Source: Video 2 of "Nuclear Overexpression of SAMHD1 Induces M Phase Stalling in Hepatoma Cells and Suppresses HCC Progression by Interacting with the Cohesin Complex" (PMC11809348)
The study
The authors examine the protein SAMHD1 in liver cancer, using patient tissue, mice and human hepatoma cell lines. In culture, they overexpress HA-tagged SAMHD1 in the nucleus by lentivirus and compare these cells with empty-vector controls.

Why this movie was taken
It is one of two movies, one of a control and one of a SAMHD1-overexpressing HepG2 cell, made to follow chromosomes through mitosis. By the order in the text this one is probably the overexpressing cell, but the caption gives only the video number, so this is unsure. Cells were held in G2 with RO-3306 (4 µM, 20 h), then released into fresh medium. Blue is Hoechst 33342 (DNA); grey appears to be transmitted light. Single panel, 17 frames. Images were taken every 3 min for up to 4 h at 37 °C; the interval between the frames of this file is not confirmed. No clock or scale bar is visible in the frames supplied.

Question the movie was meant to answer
After release from the G2 block, what do the chromosomes and the cell do over time?

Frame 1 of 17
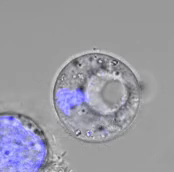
The system is a HepG2 hepatoma cell released from a G2 block. RO-3306 inhibits CDK1, and washing it out lets CDK1-cyclin B drive mitotic entry: chromatin condenses, the nuclear envelope breaks down, the cell rounds, and microtubules gather chromosomes at the spindle equator. The spindle checkpoint normally delays anaphase until kinetochores are attached; cyclin B destruction then permits chromatid separation and cytokinesis. The experiment asks whether nuclear SAMHD1, best known as a dNTP hydrolase that also acts in DNA repair (PMC9640623), alters this sequence, although it is uncertain that this cell overexpresses it.

The central cell may be mitotic, but this frame does not settle it. It is nearly spherical, and its bright Hoechst-stained DNA forms a small, irregular, lobed mass, unlike the broadly stained nucleus of its interphase-like neighbour. No chromosome arms or plate can be made out, and weak Hoechst haze in the cytoplasm beside the mass, about twice that across the vacuole, suggests more DNA above or below the focal plane. Prometaphase chromosomes or a slice through a deformed nucleus would both fit, because spindle and envelope are unlabelled.

The DNA lies off-centre, between the cortex and a large vacuole-like compartment containing a second round body without Hoechst stain. This could be a swollen vacuole, an intracellular lumen or an engulfed remnant. In cultured liver cancer cells, HepG2 included, a cell that has engulfed another shows a round inner cell and a nucleus bent into a crescent (PMC10787830). The smooth, unblebbed surface suggests an intact cell.

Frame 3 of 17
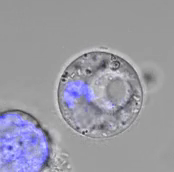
The chromatin stays in one main mass, with no sign of anaphase. Over these frames the Hoechst-stained DNA changes from a compact lobed clump into an arch, with two arms around a granule-poor patch of cytoplasm, and its outer edge draws slightly inward from the cortex while its visible area hardly changes. A spindle could produce this: in other human cells, prometaphase chromosomes are arranged in a rosette and then a ring around the spindle (PMC5832872). The clear patch could then be spindle territory, but it carries a weak Hoechst haze, nearly double that on the far side of the vacuole, so DNA lying out of focus there is at least as likely. A nucleus bent around something, cut at a new level, would look similar.

The arm beside the vacuole follows its edge, so the compartment may be shaping the chromatin. A faint speck below the arch could be a stray chromosome, but similar specks lie in and around the vacuole, so stained vesicles are as likely. The cell stays round and smooth while its granules reposition, which supports a living cell.

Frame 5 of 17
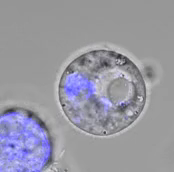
More chromatin comes into view and no longer looks like one mass, and the cell has still not made an orderly anaphase. The arch first lengthens along the cortex, then its arm fades and most of the Hoechst-stained DNA sits in a rounder clump with a notch. Two smaller patches now lie apart from it and stay in view: a brighter one at the vacuole's edge and a fainter one near the cortex. They are unequal and scattered, not paired sister sets. They could be chromosomes that have not joined the main group, as can happen when kinetochores attach poorly or a spindle has extra poles.

Total Hoechst signal in the cell rises by about 40% over this interval, which the cell cannot achieve by moving its chromosomes within the plane. Some of this DNA was therefore probably already present and has entered the focal plane, and weak haze still links the clump and the patches. The patches may be parts of one larger body that meet out of focus; the one by the vacuole could also include dye in its rim. The supposed spindle territory now looks granular, which weakens that guess. The surface remains round, with no furrow or blebs.

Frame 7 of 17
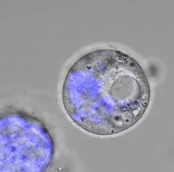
The chromatin now occupies much of the cytoplasm on its side of the vacuole, and there is still no metaphase plate or paired separation. The main clump first pushes a lobe toward the vacuole, then in the latest frame Hoechst-stained DNA extends down the cortex and beneath a granular patch, nearly linking up with the two outlying patches in a broken ring. The patches therefore probably belong to one open array and are not stray chromosomes. It could be chromosomes around a disorganised spindle or a ring-like slice through a curved nucleus.

The stained area nearly doubles while its brightness stays level. DNA content cannot rise this fast, and spreading or decondensing the same DNA should dim it, although part of the display is clipped. The larger area is therefore mostly DNA entering the focal plane. Focus does change: debris on the substrate beside the neighbour fades from view over the same frames. The neighbour's nucleus is not clearly brighter, arguing against a general staining increase. Small new specks above the clump could be chromosome pieces or stained vesicles. The cell remains round, without a furrow, so it has not divided.

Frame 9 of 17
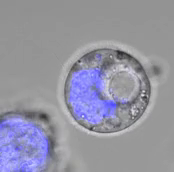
The Hoechst-stained DNA now behaves as one continuous territory, closer to a nucleus than to chromosomes on a spindle. The gaps in the broken ring fill first, joining the outlying patches to the main mass, and the DNA then settles into a broad, fairly even crescent indented by the vacuole. The multipolar-spindle reading becomes less likely. Mitotic slippage, in which cyclin B slowly drains away despite an active checkpoint, is not shown: the mass becomes slightly brighter as it widens, the opposite of what decondensing the same DNA should do.

The simpler reading is that an indented nucleus, or a broad chromosome mass, has come more fully into the focal plane. The neighbour's edge and the granules over its nucleus blur in the same interval, so the focal level is changing for both cells. A crescent around a rounded inclusion is the nuclear shape seen in liver cancer cells that have engulfed a neighbour (PMC10787830), so this cell may never have been in mitosis; roundness alone does not prove it.

The smooth membrane argues against overt lysis, though not against stress. Small stained specks persist away from the crescent and at the vacuole's rim; they could be micronuclei or dye-holding vesicles. No furrow or second DNA mass has appeared.

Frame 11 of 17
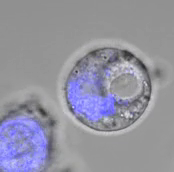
The Hoechst-stained DNA is still a single undivided mass, but it no longer fills its side of the cell in focus. The half beside the upper vacuole turns patchy first, then fades to a weak haze around a clear area, leaving a broad block below with an arm along the cortex. The neighbour's nucleus stays bright, which argues against bleaching or a general loss of dye.

Part of the chromatin is probably leaving the focal plane: the faded area keeps a haze about three times that of cytoplasm across the vacuole. The cell is not clearly rolling, because the vacuole and a dark granule cluster at the cortex keep their places while the DNA outline changes. A shift of focal level through a curved mass, or movement of the chromatin itself in depth, fits better. The remaining DNA keeps its even texture and shows no rods or plate.

The body inside the vacuole becomes oval and its surroundings more granular, perhaps from deformation or the same change of level. The cortex stays smooth, with no furrow.

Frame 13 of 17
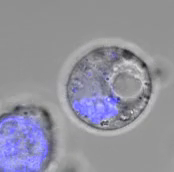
The in-focus chromatin reduces to one block at the side of the cytoplasm below the clear area, and the cell still has not divided. The arm of Hoechst-stained DNA along the cortex thins to a remnant and then disappears, while a notch beside the vacuole opens briefly and closes. The bright area falls by about a third, but this does not show the cell gathering its DNA. The clear area above the block keeps a Hoechst haze about five times that on the far side of the vacuole, and the block hardly brightens, so much of the chromatin probably lies there out of focus. With no plate or paired masses I cannot call the block metaphase. The vacuole and the dark cortical granule cluster stay in place, which argues against a roll of the whole cell. Paler patches inside the block may be overlying vesicles rather than chromatin structure.

A few stained specks remain where the arm lay; they could be chromosomes left behind or dye-holding vesicles. The vacuole's inner body looks rounder again, so its oval shape was reversible. The smooth cortex shows neither furrow nor apoptotic blebs.

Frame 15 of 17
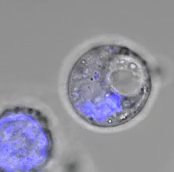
The cell keeps its chromatin as one undivided block, and its bright area changes little now. The Hoechst-stained mass mostly shifts and tilts: its end at the cortex thins and draws inward, while the end against the vacuole thickens and brightens, leaving a shallow notch facing the clear cytoplasm. The vacuole and the dark cortical granule cluster hold their places, so the block moves, or a different part of it comes into focus, without the cell turning. Microtubule pulling on condensed chromosomes could do this, but so could a nucleus pressed against the vacuole. The clear cytoplasm still carries Hoechst haze, so the block is probably not all of the DNA. No plate or paired masses form, so mitotic arrest remains unproven.

The pale patches inside the block largely vanish, as expected if they were overlying vesicles. The stained speck near the cortex fades and others change position among moving granules, which favours dye-holding vesicles over chromosomes left behind.

The neighbour smooths out a bulge in its cortex while its nucleus stays large and smooth-edged, consistent with a live interphase cell. The central cell's cortex shows neither furrow nor blebs.

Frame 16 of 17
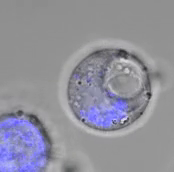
The cell still holds its chromatin as one main block, and this interval brings reshaping without segregation. The Hoechst-stained mass becomes patchier, its notch shallower and its cortical end more ragged, while a small patch now sits apart at the vacuole's rim, where the block's thick end had been pressed. That patch could be a chromosome fragment or lobe left behind as the mass shifts, but the block may simply connect to it outside the focal plane. The neighbour's nucleus also looks more mottled, so the new texture probably owes something to focus and is not evidence of condensing chromosomes.

The vacuole's inner body flattens into an oval again and its bright granules move with it, while others come to overlie the block's lower edge. The compartment may be deforming, or a slightly different level of it may be in focus; the dark cortical granule cluster barely moves, so a roll of the cell is not needed. Stained specks again change place among the granules, still favouring vesicles. The cortex remains round, with no furrow or blebs, so neither mitotic exit by division nor overt apoptosis is visible.

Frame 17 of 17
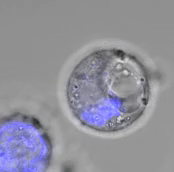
The cell ends the movie with its chromatin in one undivided mass, having neither visibly separated its chromosomes nor begun cytokinesis. Over this interval the Hoechst-stained block becomes compact and even, its notch fills, and its vacuole-side half moves off the cortex, leaving granules in between. The patchiness I noted last time has reversed, so it was probably focus. The patch at the vacuole's rim thins and now nearly touches the block, so it is more likely a lobe than a lost fragment.

The inner body loses much of its distinct rim, especially away from the chromatin, and a smooth, darker space bounded by a thin curved membrane lies below it more clearly than before. The compartment may be remodelling or have several chambers that come into focus at different levels.

Across the movie the chromatin looks small, then broad, then small again without a metaphase plate, and a Hoechst haze marks its territory whenever the bright part is small. Much of this change is therefore probably different levels of one curved mass passing through focus. Mitotic arrest fits, but a nucleus deformed by the vacuole in a rounded G2 cell fits at least as well. Without a spindle or envelope marker, a confirmed frame interval or a known genotype, no effect can be assigned to SAMHD1.

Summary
After RO-3306 washout, CDK1-cyclin B can drive chromatin condensation, envelope breakdown and spindle assembly. The checkpoint then holds back anaphase until kinetochores are attached. The central cell is already round in frame 1, with a compact, lobed Hoechst-stained mass beside a large vacuole, so any rounding came earlier. The mass appears as an arch by frame 3, a clump with two outlying patches in frame 5, a broken ring by frame 7 and a broad crescent by frame 9. From frame 11 it loses area, becoming a block by frame 13 that stays undivided to frame 17. The in-focus area and total signal rise about threefold and then roughly halve, with little change in brightness, and a weak haze fills the territory whenever the bright part is small. DNA amount cannot change this way, so different levels of one curved mass are probably passing through focus; the neighbour and substrate debris also lose sharpness. The vacuole and a cortical granule cluster keep their places, so the cell does not clearly roll. It shows no metaphase plate, sister separation, furrow or apoptotic blebbing. The neighbour keeps a large, apparently interphase nucleus. At 3 min per frame the movie spans 48 min; if it covers 4 h, frames are about 15 min apart. Neither is confirmed, but 3 min is likelier: in the companion movie, also 17 frames, anaphase opening to two cells takes about three frames, plausible as 9 min and slow as 45 min.

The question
The movie answers this partly. In the supplied frames, the chromatin outline changes but never visibly segregates, and the cell stays round without dividing. Frames 1, 5, 9, 11 and 17 show this best. The companion cell (Supplemental Video 1) holds a clear plate by frames 5 to 8, separates its chromosomes in frames 9 and 10, with strands between the sets, and has divided by frame 12. The two cells differ plainly, but the difference may be that this one is not in mitosis: prometaphase arrest and a deformed G2 nucleus both remain possible, and slippage has no direct support. Over 48 min, lack of division could be ordinary; in RPE-1 cells released from RO-3306, mitotic cells peak at 40 to 45 min and few remain by 70 min (PMC12112338). Over 4 h it would suggest a delay. Strong illumination alone can prolong mitosis (PMC10620154). With one cell per movie and uncertain genotype, nothing can be attributed to SAMHD1.

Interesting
1. The vacuole holds a round body without Hoechst stain, which turns oval and loses much of its distinct rim by frame 17, when a smooth space bounded by a thin membrane lies below it. It could be an engulfed cell remnant, since HepG2 cultures contain such cell-in-cell structures and host nuclei become crescent-shaped (PMC10787830), or a fluid vacuole or lumen. Confidence: high that the compartment exists, low on identity. Test: membrane dye, LAMP1 and canalicular markers, with z-stacks.

2. A granule-poor zone borders the DNA from frame 11 to 17 and carries a Hoechst haze several times that of cytoplasm across the vacuole. It is probably chromatin or nucleus out of focus; a spindle excluding organelles in front of out-of-focus chromosomes remains possible. Confidence: moderate that it is DNA haze, low on mitotic state. Test: z-stacks with fluorescent lamin or a nuclear import reporter, and live tubulin dye; cyclin B1 reporter.

3. The neighbour is also rounded at its visible edge but has a much larger stained nucleus in this plane. It may be polyploid, or still in G2 after the block. Confidence: moderate on size, low on cause. Test: integrated DNA content through z, centrosome counts and lineage tracking in both cell lines.

